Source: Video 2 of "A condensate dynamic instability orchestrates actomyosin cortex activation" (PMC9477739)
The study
The authors film C. elegans oocytes around meiotic maturation, the oocyte-to-embryo transition, and ask how the actomyosin layer beneath the plasma membrane is organised at this time. They follow fluorescently labelled cortical proteins and, in other experiments, deplete actin regulators by RNAi.

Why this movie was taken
Oocytes removed from the mother can mature without fertilisation, so the cell surface can be imaged more clearly than inside the animal. This movie shows one such isolated oocyte, with no RNAi or drug mentioned. Magenta is LifeAct::mKate, which labels F-actin; green is NMY-2::GFP, non-muscle myosin. It is a single two-colour panel. The paper describes the isolated-oocyte assay as TIRF microscopy under highly inclined (HILO) illumination, which images structures near the cell membrane. The printed clock (min:s) runs from 00:00 to 40:00 over 481 frames, so about 5 s per frame if evenly spaced. Scale bar 10 µm.

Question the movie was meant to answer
How do the amount, arrangement and movement of F-actin and myosin at the oocyte surface change, if at all, over these 40 min?

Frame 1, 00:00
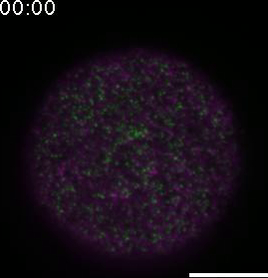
The oocyte's surface is supported by a cortex, a thin layer of actin filaments under the plasma membrane that myosin II can pull on. In C. elegans generally, Arp2/3 nucleates branched actin, formins build unbranched filaments, and RhoA promotes both formin activity and the assembly of NMY-2 into bipolar minifilaments that slide actin and generate tension. Turnover renews the network within tens of seconds. The embryo later relies on this contractile layer for polarity and division, so the movie asks how the cortex behaves as an oocyte passes through maturation, here without sperm or surrounding gonad.

At this moment the cortex looks sparse and weakly organised. LifeAct reports low F-actin, mostly a faint haze with small specks and an occasional short, curved fibre, rather than a continuous meshwork or bundles. NMY-2 is already at the surface as many small puncta, probably minifilaments or little groups of them, spread over the whole visible face. Some puncta overlap F-actin specks, and one denser NMY-2 cluster with a trailing arm lies near the centre, perhaps a local contractile patch or a remnant from before isolation. Myosin is therefore present before a dense actin network is visible. A single frame cannot show whether it is pulling, or exactly which meiotic stage the oocyte has reached.

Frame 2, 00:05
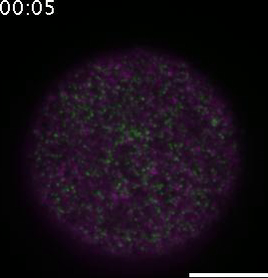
Over these 5 s the cortex keeps its overall state: F-actin remains low, NMY-2 remains scattered, and neither marker shows coordinated flow or coalescence. The larger assemblies hold their places. The central NMY-2 cluster and its arm, a loose ring of puncta off to one side, and a few small F-actin patches can all be recognised again, so they are probably attached to the cortex or to something just beneath it rather than diffusing freely. The central cluster is not clearly tightening, which gives no sign that it is pulling its surroundings inward.

Many of the finest puncta cannot be matched between the two frames, and the short actin fibre beside the cluster is no longer distinct. Rapid turnover of small filaments and minifilaments could explain this, but so could movement out of the thin illuminated layer or noise in so dim a signal. Two frames cannot separate these.

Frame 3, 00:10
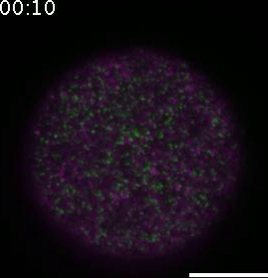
The cortex is still in its sparse, quiet state: F-actin has not built up, and NMY-2 remains spread over the surface as separate puncta with no shared direction of movement. The central NMY-2 cluster and its arm, the looser groups around it and a compact F-actin patch nearby keep their relative positions for another 5 s. That strengthens the idea that the larger assemblies are held by the cortex, and it argues against strong local contraction, which should draw neighbours together.

Within this stable layout, individual NMY-2 assemblies vary. The central cluster looks a little less filled, a group near the cell's edge has dimmed and loosened, and a small spot beside the central cluster has become distinct. Minifilaments exchanging subunits or binding and leaving sparse actin could do this, but changes this small are close to the frame-to-frame flicker, so turnover remains a guess.

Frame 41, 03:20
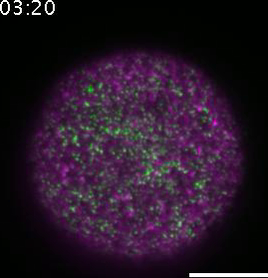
The oocyte's cortex brightens in both markers together over these three minutes: LifeAct roughly doubles across the whole visible face, and NMY-2 rises by the same factor or slightly more. A mottled F-actin layer with a few compact foci replaces the earlier faint haze, while the NMY-2 puncta stay discrete. Filaments and minifilaments could both be assembling, as RhoA would drive in other cells, but the relative texture of each marker hardly changes and the outline keeps its width of about 26 µm. The surface settling into the thin illuminated layer would look much the same, so this rise alone does not establish a build-up of the cortex, nor actin running ahead of myosin.

The NMY-2 puncta gather into loose groups that form and disperse within a minute or so, with no shared flow or lasting contraction. One small assembly near the edge holds its place for roughly two minutes, but the original central cluster loses its shape, so the anchoring inferred earlier applies over seconds and not generally over minutes.

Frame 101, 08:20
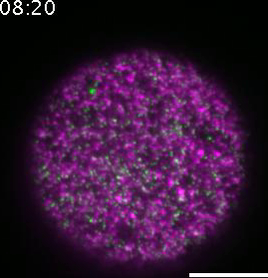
The oocyte's F-actin is now changing its arrangement more than its amount. Both markers rise together, but ever more slowly, for about the first three minutes of this interval, LifeAct gaining roughly a third by 06:40. Mean LifeAct then levels off, while F-actin sharpens into a coarse network of many bright foci separated by actin-poor gaps, the relative contrast of the foci growing by about a quarter by 08:20. F-actin is therefore probably becoming concentrated at many local sites. Arp2/3-driven branching would fit: C. elegans oocytes are known to form hundreds of transient cortical condensates rich in N-WASP, Arp2/3 and actin as the cortex is activated (PMC11648614), but neither regulator is labelled here. The pattern of foci is largely replaced within about a minute.

NMY-2 does not follow actin after about 06:00. It falls by about a fifth, and its loose groups come and go, although one spot near the edge persists throughout. These opposite trends argue against simple settling onto the coverslip, which should brighten both markers; bleaching could add to the NMY-2 loss. With no shared flow or converging foci, myosin contraction is unlikely to be making this pattern.

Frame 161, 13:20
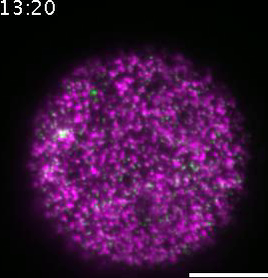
The oocyte's cortical F-actin is resolving into a dense field of separate foci, while NMY-2 drains to its lowest level since the first minute, about half its early peak by 12:30. Bleaching may contribute, but the lone NMY-2 spot near the edge dims less than the rest, so loss of cortical myosin is probably part of it. LifeAct foci sharpen until about 11:40 with little change in mean LifeAct, which begins to rise again only from about 12:30. About half the foci can no longer be matched after 30 s and about two thirds after a minute, so they are probably renewed continually: filaments nucleate at many small sites, perhaps through Arp2/3, then disassemble. The lone NMY-2 spot carries little F-actin, so it is probably an inert aggregate rather than a contractile unit.

One local event breaks the pattern. A patch rich in both NMY-2 and F-actin forms near the margin from about 12:45 and is compact by 13:15, with a weaker mixed patch nearby along the same side. A local RhoA pulse could recruit both, making this a possible first contractile site, but a membrane fold could also brighten both markers. Neighbouring foci show no clear convergence.

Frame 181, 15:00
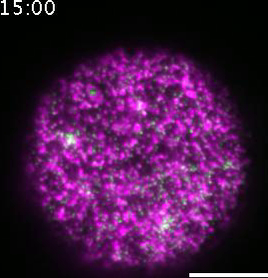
The cortex is starting to recruit NMY-2 into its actin-rich layer, broadly as well as at several local sites. Averaged over the face, LifeAct rises by about a fifth and NMY-2 by about two fifths, so myosin's long decline has reversed, which bleaching cannot explain. The mixed patch near the margin lasts the whole interval, gains NMY-2 until about 14:25, then shifts roughly a micrometre inward by 14:45 while the lone NMY-2 spot stays put, and ends weaker. Its weaker companion has faded, but new patches rich in both markers appear from about 14:25, one opposite the first and one nearer the centre. Scattered NMY-2 puncta also thicken around the opposite patch.

Repeated appearance at separate sites makes an isolated membrane fold less likely. Local RhoA activity, driving both formins and minifilament assembly, would fit but is not labelled here. The small shift could mean local pulling, though no surrounding foci clearly converge. A nearby NMY-2 group with little F-actin lasts only about a minute, so myosin clustering alone does not ensure a lasting patch. Elsewhere, F-actin foci persist as a dense field.

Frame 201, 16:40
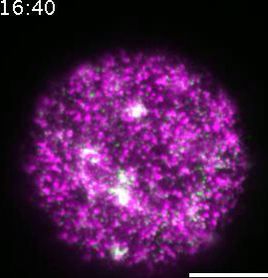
The cortex has moved into a regime of local, transient actomyosin assembly, with patches rich in both F-actin and NMY-2 growing and dispersing out of phase. The original marginal patch breaks up by about 15:35. The one opposite it strengthens, stays compact until about 16:05, then is gone by 16:25, a life of roughly two minutes. Meanwhile the patch nearer the centre keeps growing almost in place, a new one forms inward of the original site, and several separate NMY-2 spots below the centre thicken and join from 15:35 to 16:25 into the strongest patch so far.

Such asynchronous turnover resembles the RhoA-driven pulses of the C. elegans zygote, where RhoA promotes both filament growth and minifilament assembly before delayed inhibition ends the pulse; that mechanism is a guess here. Joining spots hint at local pulling, but they shift little, so recruitment between them probably contributes most. Elsewhere F-actin foci persist without cortex-wide flow.

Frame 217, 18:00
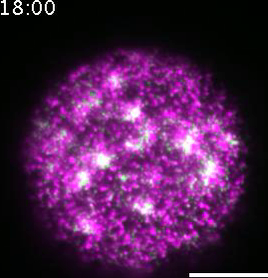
The cortex is now making many actomyosin patches at once: the few present at 16:40 have become about ten, spread over most of the surface, while older ones are dismantled. Their timing shows an order. Below the centre, the strongest patch and its neighbour lose F-actin first, leaving NMY-2-rich remnants by about 17:20; one then disperses and the other shrinks to a small spot by 18:00. Beside them an F-actin-rich streak appears, gains NMY-2 by 17:35 and shortens into a compact patch. Toward the opposite margin, broad F-actin enrichment likewise precedes the strongest NMY-2 gain, after 17:20.

Actin assembly therefore seems to lead, with myosin joining later and outlasting it. This fits a pulse with delayed actin disassembly, possibly driven by RhoA and its inhibitors. The shortening streak is a better hint of local contraction than before, though redistributed assembly could produce it. The patch nearer the centre persists almost in place, so lifetimes differ, and no cortex-wide flow has begun.

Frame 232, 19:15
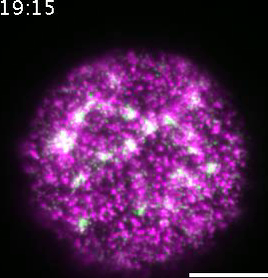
The cortex keeps cycling its actomyosin patches, and several now pass independently through the same order, strengthening the actin-first, myosin-later sequence. Three patches, one near the centre and two farther out on the same half of the cell, begin rich in both markers or mainly in F-actin. Each loses LifeAct from about 18:25 to 18:50 while NMY-2 remains, leaving small NMY-2-rich remnants by 19:15. Another near them enlarges until about 18:40, then shrinks, so the clocks are local and unsynchronised.

Replacement keeps pace with loss. A weak mixed site near one margin grows into the strongest patch, a broken arc of F-actin and NMY-2 forms beside it, and diffuse new patches appear on the opposite side as older ones there shrink. Delayed actin disassembly after a RhoA pulse remains a plausible guess.

A loose streak near the centre also condenses into a compact patch, consistent with local NMY-2 pulling, though preferential loss of its edges would look similar. Patches mostly stay in place, without cortex-wide flow.

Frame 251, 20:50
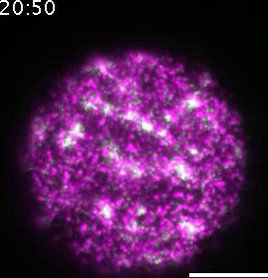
The cortex is now reusing ground it has just cleared. The two compact patches near the centre lose F-actin by about 19:45 and are nearly gone by 20:00, then from 20:20 a broader mix of F-actin and NMY-2 rebuilds across much the same area. Clearing one patch therefore blocks new assembly there only briefly, as would fit delayed inhibition that fades so RhoA could fire again, though neither is labelled.

A new site below the centre follows the actin-first order: diffuse F-actin at 20:00 brightens by 20:20, gains NMY-2, and becomes a compact patch by 20:50. Local contraction or loss of its edges could explain the tightening. The strong marginal patch dwindles from about 20:20 and breaks in two.

The broken arc loses its link to that patch, and its inner part becomes a nearly straight chain of patches by 20:50. One member, NMY-2-rich around 20:20, sits in F-actin again, so loss of actin need not end a site. The chain may be under tension, or simply aligned by chance. The cortex still shows no shared flow.

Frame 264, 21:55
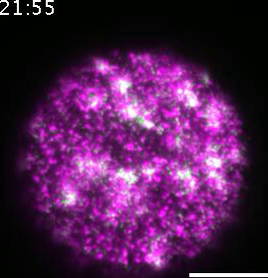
The cortex goes on clearing and rebuilding patches, and the neighbouring structures now look more like separate local sites than one contractile cable. The straight chain comes apart member by member: its inner end becomes NMY-2-rich by about 21:20 and has almost gone by 21:55, while the middle members stay rich in both markers. This weakens the idea of shared tension along it.

Two patches in the rebuilt central zone become joined by an F-actin strand around 21:10 to 21:20. NMY-2 then thickens along the strand beside one patch, but the pair does not draw together and the link breaks by 21:55. Local pulling may be resisted by the surrounding network, or assembly alone may have bridged them.

The actin-first order recurs. A patch near the lower margin tightens, loses F-actin by 21:20 and leaves an NMY-2 remnant that is gone by the end. Along the nearest side margin, diffuse F-actin at 21:20 becomes NMY-2-containing patches by 21:55. Delayed actin loss still fits, with no cortex-wide flow.

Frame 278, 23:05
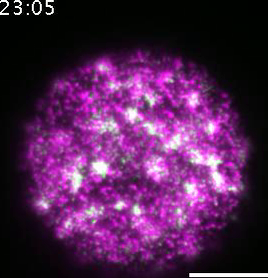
The cortex starts a second, broad build-up of NMY-2 while it keeps firing and clearing local pulses: over this minute NMY-2 rises by about 30% across the face and LifeAct by only about 5%, so the cortex is becoming richer in myosin. One neighbourhood shows three stages of the cycle side by side. The central patch loses F-actin by about 22:20, persists as an NMY-2-rich remnant until 22:40, and is gone by 22:55. Beside it, diffuse F-actin gains NMY-2, breaks into smaller clumps, and ends as two compact spots. On its other flank, F-actin and NMY-2 fill in a broad arc around an actin-poor gap by 22:30, and between 22:40 and 22:55 the arc splits into two dense patches.

The arc's outer end recedes toward the rest as it condenses. NMY-2 may be pulling the network into clumps until weak links fail, but selective disassembly between them would look similar.

Elsewhere, patches align from near the centre to the side margin, briefly bridged by F-actin around 22:40, then become more discrete without clearly converging. Assembly into adjacent ground could explain these short-lived arcs and lines. No cortex-wide flow appears.

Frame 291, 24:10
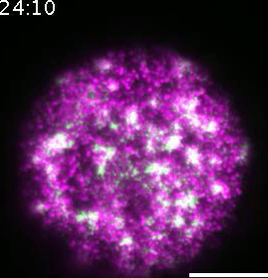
The cortex keeps cycling its patches, and the actin-first order now shows in space within single patches. Of the two dense patches left by the arc, the outer one breaks up by about 23:25. The other loses F-actin from one side, leaving an NMY-2-rich end there by 23:40, while F-actin and then NMY-2 build up on its opposite side. By 24:10 it is forked, with F-actin-rich arms and a thin NMY-2-rich tail. A patch nearby and a condensing streak near the lower margin also become NMY-2-rich at one end. Activation probably spreads into fresh ground while inhibition clears older parts, as in an excitable RhoA system, though neither is labelled. NMY-2 pulling could contribute to the change in shape.

The two compact spots vanish by 23:40, leaving F-actin-poor ground. Meanwhile, diffuse F-actin near a side margin gains NMY-2 and grows into one of the strongest patches. Patches go in different directions, without cortex-wide flow.

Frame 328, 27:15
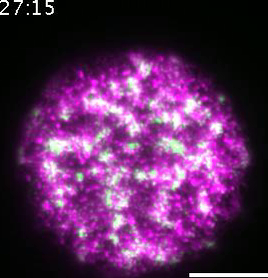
The cortex completes its NMY-2 build-up and then cycles at a steady level. NMY-2 rises until about 25:00, when dense patches cover about a fifth of the visible face, and changes little after that, so recruitment and loss have come into rough balance while individual patches still turn over. Ground that has just been cleared is used again quickly. Between the centre and one margin, a patch rich in F-actin and NMY-2 grows by 24:40, condenses, stretches by 25:40 and has dispersed into a faint mixed haze by 26:15. By 26:45 F-actin and NMY-2 refill this area, and by 27:15 they form a long, broken arc. Any local inhibition therefore seems to lift within about a minute, as expected of an excitable RhoA system, though RhoA is not labelled.

A large patch below the centre appears by 25:10, thins, becomes partly NMY-2-rich by 26:15 and is almost gone by 26:45. The forked patch instead regains F-actin and rounds up before dispersing, so renewed assembly can extend a site's life. Another patch loses F-actin from 26:15 but keeps its NMY-2 through 27:15, a slower remnant than most. Patches show no shared flow.

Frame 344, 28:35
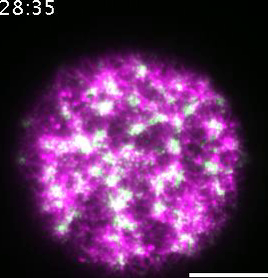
The cortex is sorting broad actomyosin zones into separate, denser patches. Below the centre, a loose ring of F-actin and NMY-2 fills in, becomes compact by 27:55 and stays in place. The long arc breaks by about 27:55, its outer part rounding up while its inner end remains a separate patch. Nearby, a diffuse F-actin band gains NMY-2 and splits into an arc and a spot by 28:35. NMY-2 pulling until weak links fail would explain this, but so would selective disassembly between patches.

Toward one side margin, the densest part of a band shifts from its outer, NMY-2-rich end to its inner end by 28:20, consistent with activation spreading into fresh ground.

Between patches, the fine F-actin foci give way to a smoother haze, with faint fibres near the margin from about 28:10. Foci may be yielding to longer, perhaps formin-built filaments, though a slight focus change could soften the foci. Patches still share no flow.

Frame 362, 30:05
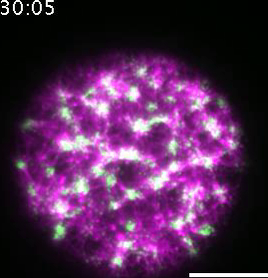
The cortex is reorganising from compact patches into a more open, linked network, and from just after 29:05 it begins to lose both proteins: LifeAct and NMY-2 each fall by a tenth or a little more by 30:05, as cleared, actin-poor gaps become bordered by arcs and strands. Disassembly has probably started to outpace assembly. Near the centre, a diffuse mixed zone condenses by about 29:05, then extends into an arc over a widening gap by 30:05. Beside it, a broad patch tightens by 29:20, stretches obliquely from 29:35, and is bridged by F-actin to a marginal patch. Tension from NMY-2 could align these strands, but assembly along the borders of inhibited ground would also fit, and neighbours do not clearly converge.

The compact patch below the centre is NMY-2-rich by 29:20, then splits into small spots. A streak at the lower margin shortens by 29:05 into an NMY-2-rich remnant that persists. At another margin, NMY-2 thickens from 29:35 beside F-actin rather than clearly within it, so the actin-first sequence may vary.

Thin fibres appear near the margin around 29:35 to 29:50, and by 30:05 the NMY-2 puncta are sharper again while the actin foci have not returned. That favours longer filaments, possibly formin-built, over mere focus loss.

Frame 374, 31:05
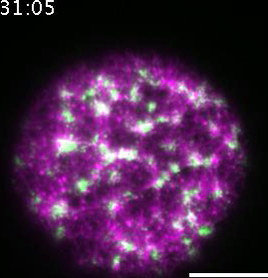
The cortex is now thinning while it takes apart the linked network it had just formed. LifeAct falls by a further sixth and NMY-2 by about a fifth in this minute, leaving both a quarter to a third below their levels two minutes ago. The NMY-2 puncta stay sharp and the oocyte's outline keeps its width, so defocus or loss of coverslip contact is a poor explanation, and disassembly is probably outpacing assembly. The links therefore look like a brief arrangement of pulses rather than a lasting meshwork. The oblique patch becomes narrower and richer in NMY-2, splitting into small spots as its F-actin bridge to the marginal patch breaks between 30:55 and 31:05. The nearby arc also frays into a compact patch and weak spots. The remaining pieces hold their places without recoil, which favours disassembly of the links over rupture under high tension.

Actin loss before myosin loss still occurs at some sites: beside the arc, an NMY-2-rich spot strengthens until about 30:35, then nearly vanishes, and a patch below the centre does likewise. The large patch toward the opposite margin, however, compacts and stays strong. Few new F-actin-rich zones appear.

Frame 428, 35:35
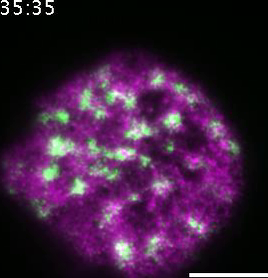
The cortex is shifting from many short pulses to longer-lived NMY-2-rich patches, while the oocyte's shape visibly changes for the first time. The steep loss of both proteins ends by about 31:20; NMY-2 then stays nearly level while LifeAct drifts lower. Patches number about 25 throughout, and a typical NMY-2 gathering now lasts about two minutes, against little more than one earlier. The central patch, the one above it and a spot below it persist through the interval. That spot, NMY-2-rich at the start, enlarges by 33:20 instead of disappearing, so an NMY-2-rich site is not always a dying remnant. NMY-2 unloading may be slowing, as if inhibition of RhoA were weaker or actin more stable. F-actin between patches is smooth and fibrous, with actin-poor gaps.

From about 32:00 one side bulges beside an indented shoulder, around a small NMY-2 patch that fades by 33:20. The lobe's LifeAct is then about a third of the cell's average and recovers to just over half by 35:35. Rising myosin tension could push cytoplasm toward weaker cortex, which then rebuilds, as in blebs of other cells. A dim blunt corner also forms farther round the margin, so general loss of roundness or changed coverslip contact could contribute.

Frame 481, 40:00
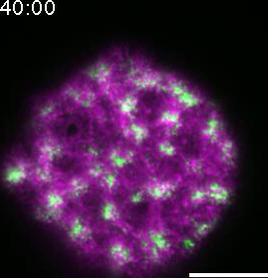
The oocyte ends the movie with its cortex still active: F-actin is smooth and partly fibrous, well below its peak, and NMY-2 sits in some two dozen or more patches, many still lasting minutes. The central patch holds its place throughout, and the one above it fades by 36:20 and refills by 37:05. A streak just below the centre shortens into a compact patch, consistent with local NMY-2 pulling. A small NMY-2 spot beside it stays poor in F-actin to the end, so not every myosin cluster becomes an actin-rich patch. Some sites are probably re-excited, though brief cycles could be missed.

After F-actin returned to the bulge, NMY-2 gathers there from about 36:00 and grows into one of the strongest patches by 40:00. Such actomyosin retracts blebs in other cells, but the lobe's base narrows by only about a tenth, so retraction has hardly begun and the bleb reading remains a guess.

Over 40 minutes, F-actin first gathered into foci while NMY-2 declined; NMY-2 then returned in local, mostly transient patches that usually began with F-actin. Both peaked near 29:00, fell, and left a fibrous cortex with longer-lived patches, without cortex-wide flow. RhoA-driven excitability remains a plausible, untested cause.

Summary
The oocyte cortex is an actin layer that NMY-2 can pull on; local nucleation and disassembly set its pattern. At 00:00 it held little F-actin, with many small NMY-2 puncta spread across it. Both markers more than doubled together by about 06:00 with little change of texture, which settling onto the coverslip could partly explain. The first clear reorganisation came from about 06:40: F-actin gathered into a dense field of short-lived foci at nearly constant mean LifeAct, while NMY-2 fell by about half, to a minimum near 12:30. From 12:45 to 15:00 the first patches rich in both proteins formed; by 18:00 about ten were present. Most gained F-actin some 15 to 30 seconds before NMY-2, lasted one to two minutes, and cleared ground was reused. NMY-2 built up again from 22:00 to 25:00, until patches covered about a fifth of the face. The foci faded between about 21:00 and 28:30, leaving smoother, partly fibrous F-actin. Both proteins peaked near 29:00 and fell by a third or more by 31:20. Longer-lived NMY-2 patches remained, and a bulge that formed from about 32:00 later gathered strong NMY-2. Repeated local RhoA activation with delayed inhibition would explain the patches, but RhoA was not imaged.

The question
The movie answers most of it for one oocyte. In amount, LifeAct at the surface rises about threefold by 12:30 and about fivefold by 29:00, then settles near threefold; NMY-2 rises, halves, rises to its maximum at 29:00 and falls again. In arrangement, the cortex passes from dispersed puncta to actin foci (13:20), to mixed actomyosin patches (20:50, 27:15), to fibrous F-actin with persistent NMY-2 patches (40:00). In movement, patches appear, condense and clear in place: no cortex-wide flow was found, and typical local drift stays below about 0.1 µm per minute. Absolute amounts are uncertain because of bleaching and coverslip contact, especially in the first minutes. Local contraction was not separated from local assembly, and there is no meiotic marker.

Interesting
First, F-actin foci fill the cortex before NMY-2 gathers in patches. About half are lost within 30 seconds. They match the transient condensates of N-WASP, Arp2/3 and actin described at this stage (PMC11648614), and in the study's companion movies such foci carry WSP-1 and ARX-2. I am confident of the order and fairly confident of the identity. They may prepare the contractile layer by seeding filaments; this movie cannot test that. In a companion oocyte strongly depleted of ARX-2, long fibres remain but WSP-1 sits in large, lasting patches, so Arp2/3 may limit the foci while other nucleators, perhaps formins, build the fibres. Formin depletion would test this.

Second, F-actin leads NMY-2 as patches rise, in roughly four of five events before 25:00, while the order of loss is much less consistent. Sites can refill within about a minute. This suggests excitable activation; in the zygote, active RhoA pulses together with NMY-2 (PMC5354522). The cause here is a guess. A RhoA biosensor imaged with both markers, and depletion of RhoA inhibitors or NMY-2, would separate signalling from contraction.

Third, both proteins decline together from 29:00, shortly before the oocyte loses its round outline. The bulge is initially dim, regains some F-actin by 35:35, then gathers NMY-2 from about 36:00 but hardly retracts. It could be a bleb under repair, a meiotic shape change or altered coverslip contact; during polar body extrusion the C. elegans oocyte cortex makes shallow ingressions all over (PMC10569601). Confidence is low. Membrane and chromosome markers in three dimensions, plus laser cuts to measure tension, would distinguish these.

